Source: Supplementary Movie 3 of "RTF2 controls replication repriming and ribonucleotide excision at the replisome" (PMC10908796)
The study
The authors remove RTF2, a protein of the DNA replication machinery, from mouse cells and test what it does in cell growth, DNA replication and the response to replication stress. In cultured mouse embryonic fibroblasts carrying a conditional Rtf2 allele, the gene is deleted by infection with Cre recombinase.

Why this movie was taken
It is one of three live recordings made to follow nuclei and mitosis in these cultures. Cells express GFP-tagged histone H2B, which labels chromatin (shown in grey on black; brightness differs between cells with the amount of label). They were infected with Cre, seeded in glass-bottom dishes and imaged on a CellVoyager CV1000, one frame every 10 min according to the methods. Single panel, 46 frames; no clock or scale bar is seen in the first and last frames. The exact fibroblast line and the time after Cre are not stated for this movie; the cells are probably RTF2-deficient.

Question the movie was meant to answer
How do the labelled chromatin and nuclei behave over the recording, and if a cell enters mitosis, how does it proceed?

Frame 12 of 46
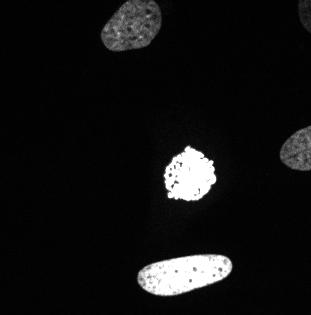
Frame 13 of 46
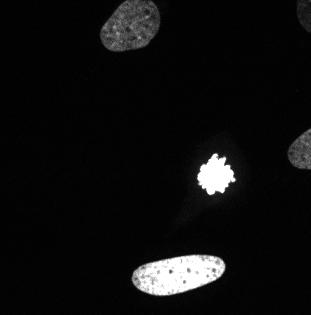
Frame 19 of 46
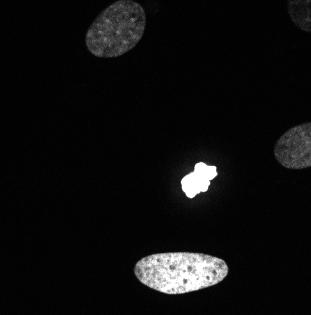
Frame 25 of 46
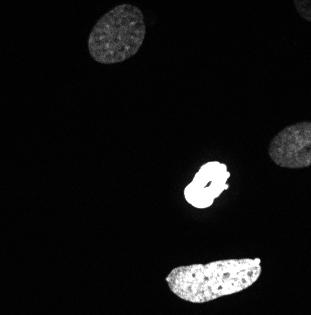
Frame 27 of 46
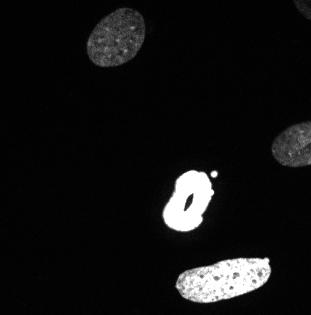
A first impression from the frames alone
The cell may exit through a failed anaphase, not classic slippage. Frames: the envelope is lost between 11 and 12 and a smooth ring is present by 20, about 80-90 min at the assumed rate. Just before exit the mass loses its projecting arms and becomes a smooth two-lobed body (19), then changes abruptly within one interval. Known: slippage from a strong checkpoint arrest usually takes hours of slow cyclin B loss, and chromosomes are most compact in anaphase. Inference: the checkpoint may have been satisfied, with sisters then failing to part because of under-replicated or entangled DNA, a monopolar spindle, or collapse of two lobes back into one mass. That would tie the failure to replication more directly than slippage does.

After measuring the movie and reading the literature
Dividing cell gives up and becomes one ring
One mouse cell lacking RTF2 packs its chromosomes smooth and tight as cells do when leaving division, but no frame shows them parting in two, and it ends with one ring-shaped nucleus, so the movie cannot show whether it tried to separate them.

The tests that would decide a failed anaphase (checkpoint and cyclin reporters, spindle poles, sister centromeres, fine 3D sampling) cannot be run on this movie, so the mechanism is untested. What follows concerns one cell.

The event is real. A heavily labelled RTF2-deficient fibroblast loses its nuclear outline between frames 11 and 12, holds its chromosomes as a rosette with projecting arms until 17, and has a single ring nucleus by 20. Before the ring, the chromatin shrinks from about 1030 to 850 pixels and its outline smooths. This is already so in frame 18, which the first reader did not have, so the change takes about two intervals.

The shape does not support separating sets. Frame 19 is one body with a shallow waist (0.92 of lobe width); the finished ring, when tilted in 25-27, gives 0.88-0.91. From 19 to 20 the long axis hardly changes while the short one widens, as in a disc turning to face the viewer. None of frames 17-20 contains two masses, and an in-plane split of 2-3 pixels would have been found. Three facts cut the other way: frame 19 lacks the hole that the tilted ring keeps, the body lengthens and narrows from 18 to 19 as a brief pull would make it, and area rises 56% by frame 20. A tilted plate remains more likely, at about 0.6. All three divisions followed to completion in the companion movies give two masses.

Smoothing also accompanies anaphase in the one normal division, so it probably marks the start of exit. But chromosomes also cluster when exit is forced by CDK1 inhibition. It cannot separate stuck sisters from slippage, or from exit around a single pole, which a rosette turning into a ring would equally suggest. Timing is soft: 10 minutes per frame gives 80-90 minutes, but stills that appear to show this cell are labelled as a 60-minute series. Either is short for classic slippage by general knowledge, yet this line's slippage time is unknown.

The paper reports the event as a failed mitosis forming a 'donut', shows it in Supplementary Fig. 2j and counts abnormal mitoses in 2k. The passages read do not discuss the exit route. The nearest known result is anaphase failure with collapsing masses after loss of SRBD1, another protein at nascent DNA; timely exit without disjunction is known from topoisomerase II loss. Verdict: a real, already reported event, with a fair mechanistic hypothesis that this movie cannot test.

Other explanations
1. Failed anaphase, checkpoint satisfied, sisters entangled, masses collapsing together (first reader's reading): about 0.3. For: exit in at most about 90 min; 18-to-19 elongation; bridges in both Movie 2 divisions and in Supplementary Fig. 2j row 4; a comparable phenotype is published (PMC11830093). Against: no gap in any frame, no clear metaphase plate beforehand, arms project in all directions up to 17, frame 19 is no more notched than the tilted ring.

2. Monopolar or unfocused spindle, exit around one pole: about 0.35. For: rosette with outward arms in 13-17, then a ring with central hole. Against: no spindle label; a polar view of a bipolar prometaphase looks alike; no hole resolved before frame 20, with saturation hiding the centre.

3. Slippage from an active but weak checkpoint: about 0.25. For: about 6 frames from envelope loss to smoothing, against 2-3 in the Movie 1 cell and 3-4 in the Movie 2 cells. Against: short compared with the usual hours (general knowledge, not measured in this line). SV40 large T lines also have checkpoint and centrosome defects (general knowledge).

4. Anaphase along the optical axis with one set out of focus: about 0.05. Against: no furrow in the haze; only one nucleus is seen to frame 45.

5. Other: about 0.05. A focus or splice artefact is rejected for 18-20: edge sharpness stays 85-95 in those frames, and frame steps are ordinary except at 46.

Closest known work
Nearest: PMC11830093 (opened): SRBD1, a protein at nascent DNA. Live H2B shows 'complete anaphase failure': chromatids briefly pulled apart, entangled, masses collapse together and decondense into an abnormal nucleus. Same: one abnormal nucleus after non-division, loss of a replication-associated protein. Differs: there the attempt is seen after a metaphase plate, with spindle data, and SRBD1 acts in early mitosis through topoisomerase II; here no attempt is seen. Left as new: only the untested idea that RTF2 loss gives the same failure.
PMC2525683 (opened): topoisomerase II loss in fly cells; centromeres do not disjoin, yet cells exit on time after satisfying the checkpoint. Different organism; no donut in the passages read.
PMC8786303 (opened): review of chromosome clustering at mitotic exit, including forced exit; explains the smoothing generically.
PMC10822581 (opened): toroidal nuclei as a marker of chromosomal instability; same end shape, no filmed route in the passages read.
PMC4686863 (abstract only): ICRF-193-treated PICH-null avian cells, sister non-disjunction and aborted cytokinesis.
PMC3777999 (opened): searched for donut or ring terms, no match.
PMC10908796: source paper, reports the non-dividing donut cell.

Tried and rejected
Waist measure as evidence for separating sets: rejected, the tilted single ring gives the same values. Tilted ring as a full account of frame 19: weakened, no hole there. Component counts at four thresholds with a synthetic split as positive control: no gap. Integrated intensity as a DNA measure: rejected, saturation. Cytoplasmic haze as an exit clock: innermost shell 21.3 (17), 25.6 (18), 20.1 (19), 15.5 (20), confounded by glare and rounding. 'Abrupt within one interval': narrowed by frame 18. Shortness as an argument against slippage: weakened, figure and Methods clocks disagree and no slippage time for this line was found. A last literature search on toroidal nuclei could not be run (limit reached).

